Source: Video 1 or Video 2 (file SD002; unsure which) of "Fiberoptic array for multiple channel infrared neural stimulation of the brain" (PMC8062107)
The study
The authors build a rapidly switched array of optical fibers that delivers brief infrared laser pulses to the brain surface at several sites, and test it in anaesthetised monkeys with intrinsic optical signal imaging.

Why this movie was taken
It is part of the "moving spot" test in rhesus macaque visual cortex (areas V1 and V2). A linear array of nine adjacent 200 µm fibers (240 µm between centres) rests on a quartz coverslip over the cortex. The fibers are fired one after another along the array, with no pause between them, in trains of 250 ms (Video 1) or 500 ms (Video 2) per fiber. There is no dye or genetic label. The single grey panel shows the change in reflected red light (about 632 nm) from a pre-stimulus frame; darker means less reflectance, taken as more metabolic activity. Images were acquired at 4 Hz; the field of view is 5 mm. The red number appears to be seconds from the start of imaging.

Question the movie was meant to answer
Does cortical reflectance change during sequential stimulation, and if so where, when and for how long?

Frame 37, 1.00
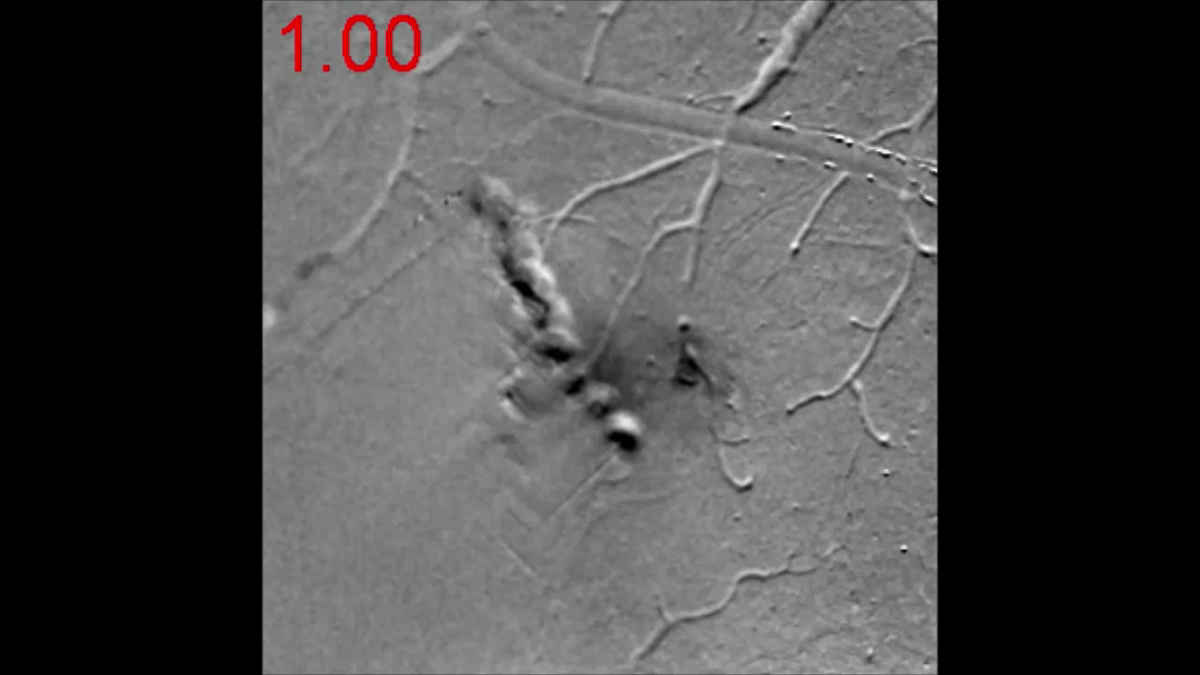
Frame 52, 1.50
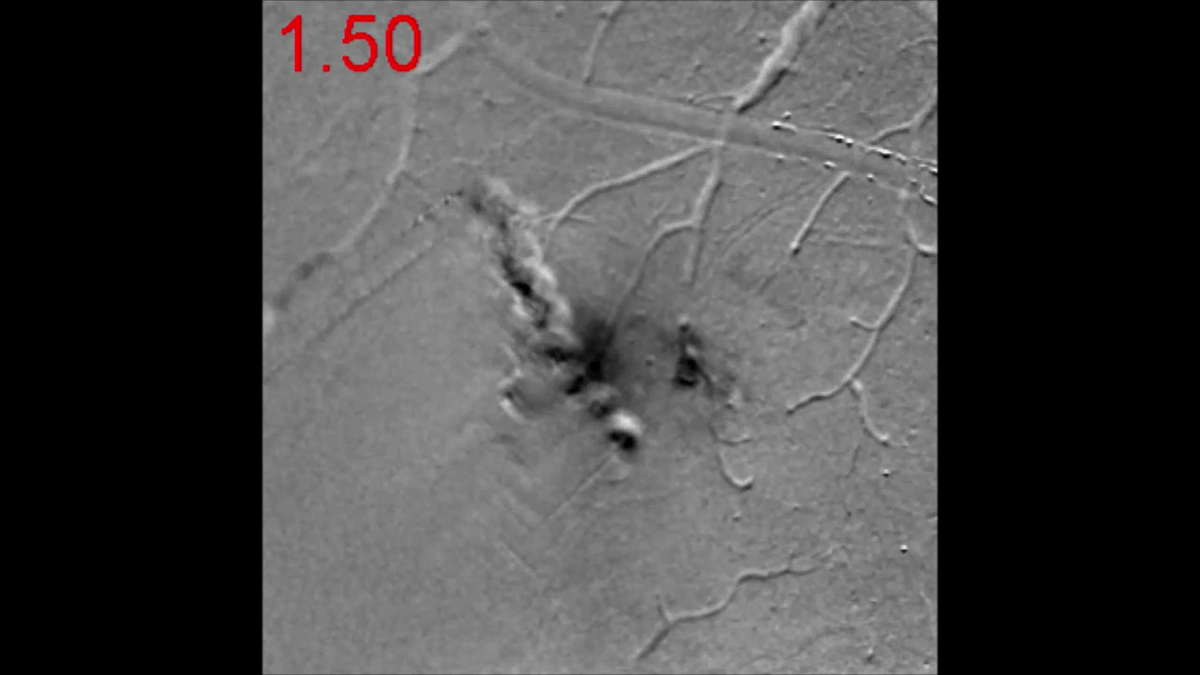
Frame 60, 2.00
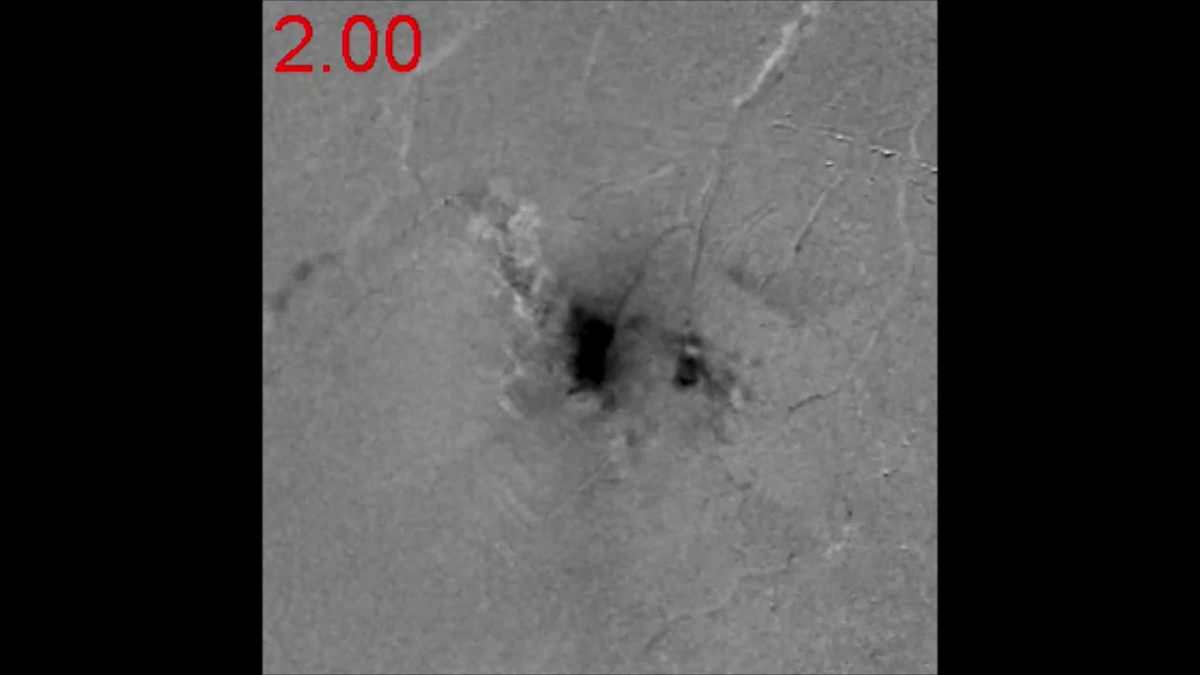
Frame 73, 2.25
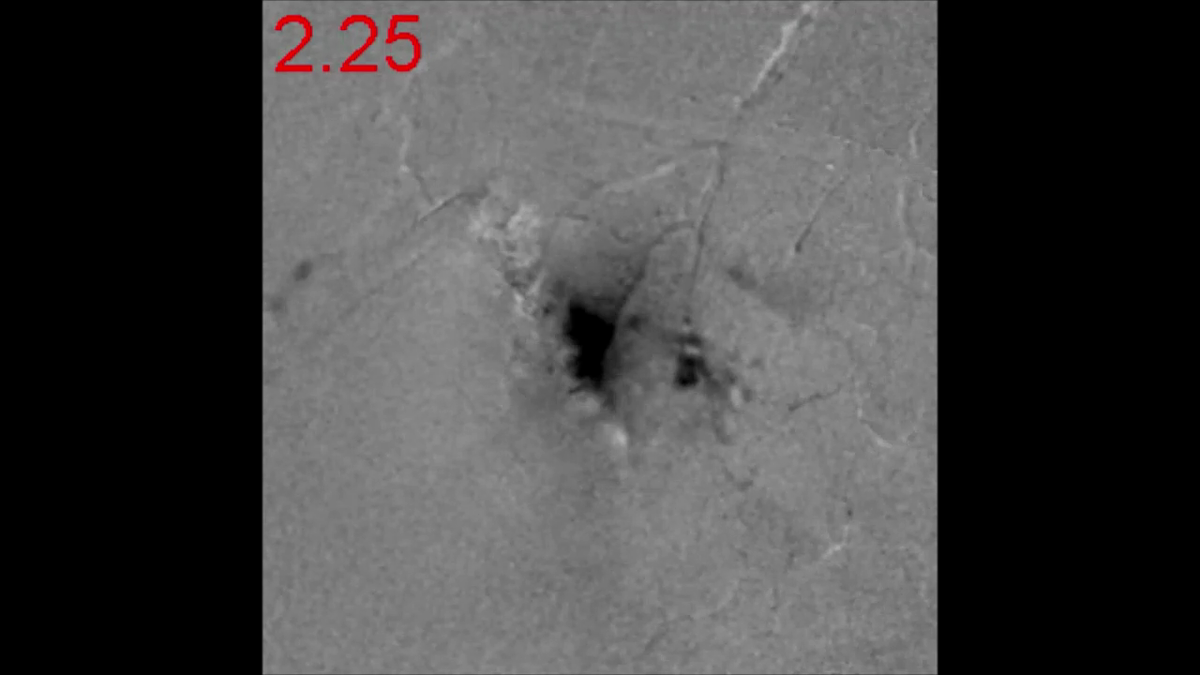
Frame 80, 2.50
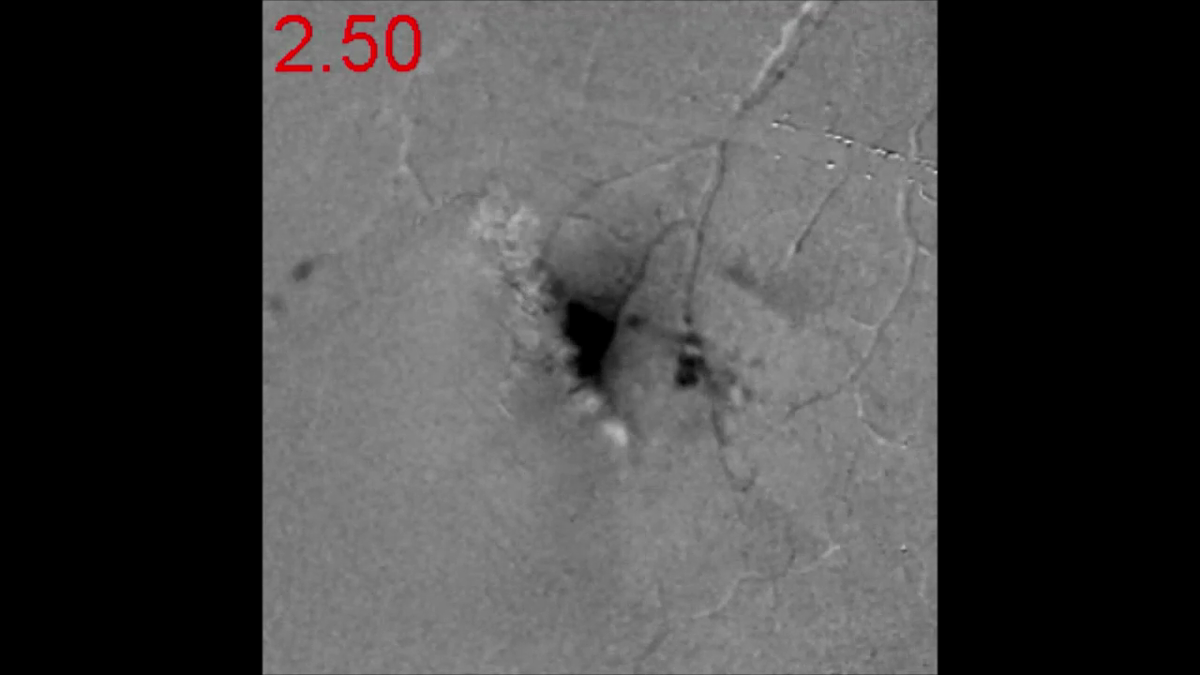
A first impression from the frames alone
Darkening runs along the lower branch away from the stimulated tissue, like a tracer bolus. The branch is light along its length at 0.50. It loses lightness first at the array end near 1.00, is dark there but light farther out at 1.50, is dark toward its bend at 2.00, and is dark to the junction by 2.25 to 2.50. The branch is roughly 1 to 1.5 mm long, so the front moves at around 1 mm/s, as a rough estimate. The notes said flow direction could not be seen, but this order hints at outflow from the core, which would make the vessel a venule. A spreading blood-volume change or heat carried by blood could look similar. Vessel edges fade over the same interval, so motion could imitate part of the front.

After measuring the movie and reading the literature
Vessels darken outward from laser-stimulated monkey cortex
Three surface vessel branches next to laser-stimulated monkey cortex really darken, and one of them darkens from its near end to its far end in both movies, as draining oxygen-poor blood would, but in the branch first picked out the order along the branch itself is not statistically secure.

Blood leaving active cortex carries less oxygen and looks dark in red light, so a draining vein should darken first near the active tissue and later downstream. The first reader saw this in a lower pial branch.

The strongest checks against that come first. Flow direction and a second wavelength were never recorded, so neither venous identity nor outflow can be tested. Taken alone, the lower branch has no secure order: half-rise scatters from 1.96 to 2.70 s, p=0.19. It becomes ordered only when the stem it joins is included. In the 250 ms movie it shows no order, and the stem and downstream vessel brighten instead. The early light appearance is motion relief. The 1 mm/s figure depends on the level chosen, from 0.97 to 3.44 mm/s, and nearest the array the surrounding tissue darkens at the same time.

What survives is real vessel darkening. After movement was modelled from distant vessels and removed, 3 of 3 branches that meet at the junction darken in the 500 ms movie and 0 of 5 unconnected vessels do. Raw frames with matched movement agree. The upper branch darkens outward in 2 of 2 movies: 2.73 to 3.40 s over 1.57 mm in one, with a similar slope in the other. The vessel beyond the junction reaches half at about 2.9-3.0 s with unchanged surroundings, though no order can be seen within it. The lower branch, beside early-fired fibers, recovers first; the upper stays dark longer. From 2.5 to 3.5 s vessel width stays at 8-9 pixels while darkness deepens, so visible dilation is unlikely. Two dark streams downstream hint at unmixed tributary blood, but they fade together.

Venous drainage of oxygen-poor blood fits best, at about 70% for the darkening as a whole and about 50% for a travelling front in the lower branch. Heated or laser-altered blood remains possible: in the paper's Figure 3, vessels darken plainly only at the highest exposure.

The paper never discusses this, but Figures 3d and 4a show dark vessels, and its Methods call such changes vascular artefacts. The nearest study opened, PMC7289453, saw the trough of the oxygen dip travel from arterioles to venules in mouse, with nearly simultaneous onset. What is left as new is the setting: pial branches in one macaque field, loaded in sequence. Imaging near 570 nm, faster than 4 Hz, with flow measured, would decide it.

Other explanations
1. Motion artefact as whole cause of darkening (about 5%); as a distorter of timing, likely. For: dominates raw contrast; the 2.5-3.0 s step coincides with it; SD001 stem and parent residuals are bright, perhaps failed correction. Against: darkening at near-null motion and in phase-matched pairs, 0 of 5 unconnected vessels.
2. Local tissue darkening around the vessel (about 8% as sole cause; likely contributor in the first 0.8 mm). For: flanks darken together there. Against: distal flanks are 1 s or more later; the downstream vessel has quiet flanks.
3. Arteriolar dilation conducted away from the site (about 7%). For: also runs outward. Against: width flat at 8-9 px as depth rises; red light is weak for oxygenated volume; converging streams. Not excluded without an isosbestic wavelength.
4. Heat or laser-altered blood carried outward (about 10%). For: exposure 0.7 J/cm2, and in Fig. 3 long dark vessels are plain only at the highest exposure, 0.64 J/cm2, where the authors suspect nonspecific thermal effects. Against: nothing direct. It would still mean outflow.
5. Delay created by graded amplitude: contributes to threshold onset times; normalised half-rise keeps the order in the upper branch but not securely in the lower.

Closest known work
- PMC7289453 (opened), nearest: photoacoustic imaging in mouse; the trough of the initial oxygen dip passes from arterioles through capillaries to venules, venule trough about 0.3 s after arteriole. Same: low-oxygen blood after stimulation, later downstream. Different: mouse, sensory impulse, direct sO2, microvessels. Its onsets were nearly simultaneous and only the trough travelled. What is left as new: pial branches in macaque beside an infrared fiber array, loaded in sequence.
- PMC8062107 (source, opened): dark vessels visible in Figs. 3d and 4a, unremarked.
- PMC11931294 (opened): total haemoglobin time courses in mouse draining veins; no front along a branch.
- PMC8270975, PMC10248142, PMC6478906, PMC6212489: opened by keyword only; no matching venous front in the passages returned.
Established knowledge, not checked here: draining veins contaminate red-light intrinsic imaging.

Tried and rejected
- Raw kymographs and profile integrals: dominated by motion dipoles.
- Gain artefact: rejected.
- Five motion bases in SD002: order kept for lower plus stem and for upper. Distant residual stays near 5 grey levels, against 16-17 before correction at peak motion.
- Lower branch without the stem: order not significant, which narrows the claim.
- SD001 as replicate: fails for lower branch, stem and downstream vessel; passes for upper branch.
- Downstream vessel's own internal order: none (slope -0.15 to -0.04 s/mm, error about 0.2-0.3).
- Single front speed: rejected. Stream-by-stream recovery: both sides fade together.
- Width test for dilation: no widening from 2.5 to 3.5 s. A first version of that script returned no output.

